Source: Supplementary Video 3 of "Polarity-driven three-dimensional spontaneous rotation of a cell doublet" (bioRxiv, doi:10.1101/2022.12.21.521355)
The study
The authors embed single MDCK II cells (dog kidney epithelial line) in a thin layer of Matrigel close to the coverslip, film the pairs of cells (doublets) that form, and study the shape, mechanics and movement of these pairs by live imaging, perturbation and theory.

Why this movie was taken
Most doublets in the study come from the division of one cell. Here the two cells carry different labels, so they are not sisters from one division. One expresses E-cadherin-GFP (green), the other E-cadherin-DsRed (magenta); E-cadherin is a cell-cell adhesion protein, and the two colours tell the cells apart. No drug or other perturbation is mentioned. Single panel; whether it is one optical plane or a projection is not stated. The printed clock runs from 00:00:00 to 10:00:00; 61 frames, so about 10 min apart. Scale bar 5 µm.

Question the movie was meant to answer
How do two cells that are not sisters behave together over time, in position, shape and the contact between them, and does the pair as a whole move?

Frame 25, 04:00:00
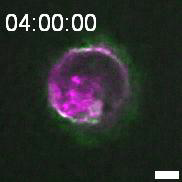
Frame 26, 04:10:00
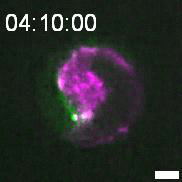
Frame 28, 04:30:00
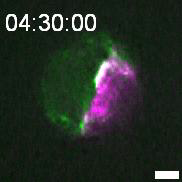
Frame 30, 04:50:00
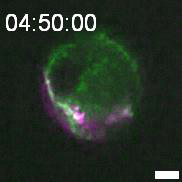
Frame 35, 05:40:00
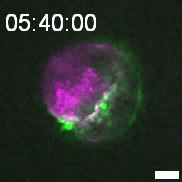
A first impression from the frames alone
The contact bulges toward the side it is moving away from, whichever cell lies there, so its curvature swaps cells every half-turn. Seen: when the E-cadherin-DsRed cell enters the section (03:20, 05:00, 07:00, 08:50-09:00), the contact is convex into DsRed. When the DsRed cell leaves (04:30, 06:10-06:30, 07:50-08:10), it is convex into E-cadherin-GFP. In the laboratory frame the bulge therefore usually points backward along the sweep. The earlier 00:10 contact fits too. 00:50, 02:50-03:10 and the S-shaped 05:20 contact do not fit clearly. Inference: a fixed cup of one cell around the other would keep its sign relative to the cells. An interface with two-fold (yin-yang-like) symmetry about the rotation axis, cut off centre, would instead repeat every half-turn with the labels exchanged. This could explain the 'reversing cup' in the notes without real changes of tension, and would mean both non-sisters contribute equivalent polarity. The two labels make this symmetry testable. At 10:00 the bulge faces the lower right; if the rule held, the sweep would have reversed or reoriented.

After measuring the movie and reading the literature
Contact between spinning cell pair often bulges backward
In one spinning pair of two unrelated kidney cells, for about five of the ten hours filmed, the wall between them mostly bulged away from the direction it was moving (19 of 22 scored frames), so it pushed into one cell and half a turn later into the other, which fits the yin-yang contact shape the authors already link to rotation in other pairs.

What could not be tested comes first. There is one two-colour doublet in one image plane, without its 3D stack or a myosin label. The three-dimensional contact shape, the position of the plane and the polarity of each cell are therefore inferred or unknown.

Two kidney cells that are not sisters, one with green and one with magenta E-cadherin, tumble around each other. The first reader proposed that their contact bulges backward along its sweep, so that its curvature swaps cells every half-turn.

I traced 41 contacts with signed bulge and velocity. In the span 03:20-08:20, 19 of 22 scored contacts bulge backward, in 5 of 6 passages: into DsRed as that cell enters, into GFP as it leaves. Similar section shares give opposite curvature, so occupancy is not the cause. The bulge turned with the sweep from upward to rightward to downward motion, so a fixed laboratory-frame effect is unlikely.

The rule is weaker over the whole movie: 27 of 37 contacts and 8 of 11 passages. Frames 4, 18-19, 24, 33-34, 53, 57 and 60-61 go against it. Frames 54-55, which the reader counted in favour, have a stalled contact. A sign-flip test over nine passages gives p = 0.012, but with all eleven my hand estimate is about 0.07. Opposite curvature on two arms at once is weakly met in frame 52 and not met in 41 or 53.

A geometric model shows how curvature can swap without any change of tension. Cup and aligned saddle keep their sign; yin-yang and three-fold reverse each half-turn if the plane misses the axis. An oblique saddle can change sign within a passage, as frames 4-5, 18-19, 24 and 33-34 do, so a saddle contribution is likely and a slipping saddle remains the main rival.

In SV7, four of four same-label doublets carry an S-shaped contact that trails rotation in 186 of 205 usable frames, with mirrored S in the one turning clockwise. The simulation trails too. SV2 and SV4 were not scored, and the swap of labels can be seen only in SV3.

The paper already reports yin-yang as the one mode correlated with rotation and draws it trailing; Fig. 1c prints both curvature signs from this movie without comment. What is left is a measurement in one non-sister pair: a new case of a known kind.

A lead, not a result: papers summarising flat-substrate pairs describe what I read as the opposite sense. Checking their original images, and fitting modes in 3D stacks of many mixed doublets, would settle both points.

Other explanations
1. Saddle whose orientation slips about the cell-cell axis or is oblique to the drifting rotation axis. For: saddle is the largest mode in the paper (Fig. 2g), and the oblique saddle gives within-passage sign change. Against: as sole cause it must slip in step with passages D-I. About 22% as sole cause; likely a contributor. One plane cannot exclude it.
2. Fixed cup of one cell around the other. For: GFP ringed in 13 and 58-60; 54-57 and 60-61 stay convex into DsRed. Against: robust opposite signs in 42-51 (+1.66 to -2.76 µm). About 4% for 21-51; plausible for 54-61.
3. True changes of tension in time. Against: needs locking to half-turns. Not tested. About 4%.
4. Laboratory-frame effect (substrate drag, optics). For: bulges in D, E, G, H point left or up-left. Against: bulge turned with the sweep between B and I. About 3%.
5. Tracing or projection artefact. For: manual endpoints; section or projection unstated. Against: jitter-stable signs, thin lines visible by eye. About 2%.

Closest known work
Nearest: source preprint 10.1101/2022.12.21.521355 (opened; no PMC id given). Same: yin-yang contact shape coupled to rotation, by 3D modes in 14 same-label doublets. Different: no measurement of the two-colour non-sister pair. Left as new: signed curvature against motion in that single pair.
PMC10259515 (opened): zebrafish hair-cell pairs; reviews a sigmoidal junction whose handedness is tied to rotation in vitro, and finds no such link in vivo.
PMC4824460 (opened): pairs on micropatterns; states yin-yang pairs rotate toward the blunt sides. Two-dimensional.
PMC9803321 (opened): simulated doublets; tension asymmetry gives engulfment (the cup rival); no rotation in the passages read.
PMC9943890 (search entry only): rotating T84 colonies.

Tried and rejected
Rule for the whole movie: 10 of 37 contacts against; passage test weakens from p = 0.012 (A-I) to about 0.07 by hand when J and K are kept.
Opposite arms in one frame: met in 52 (positive arm under 2 SD), not met in 41 or 53; in 30 and 19 the second arms are -0.15 ± 0.12 and +0.58 ± 0.20, so 30 is not decisive and 19 has one sign.
Section-occupancy cause: rejected by matched area fractions.
Cubic (S) term of SV3 traces: endpoint-sensitive, not used.
SV7 cubic term against rotation speed: Spearman 0.03-0.20 in three doublets, 0.63 in one, so only the sign is claimed.
Searches gave no closer paper; they match titles and abstracts only.

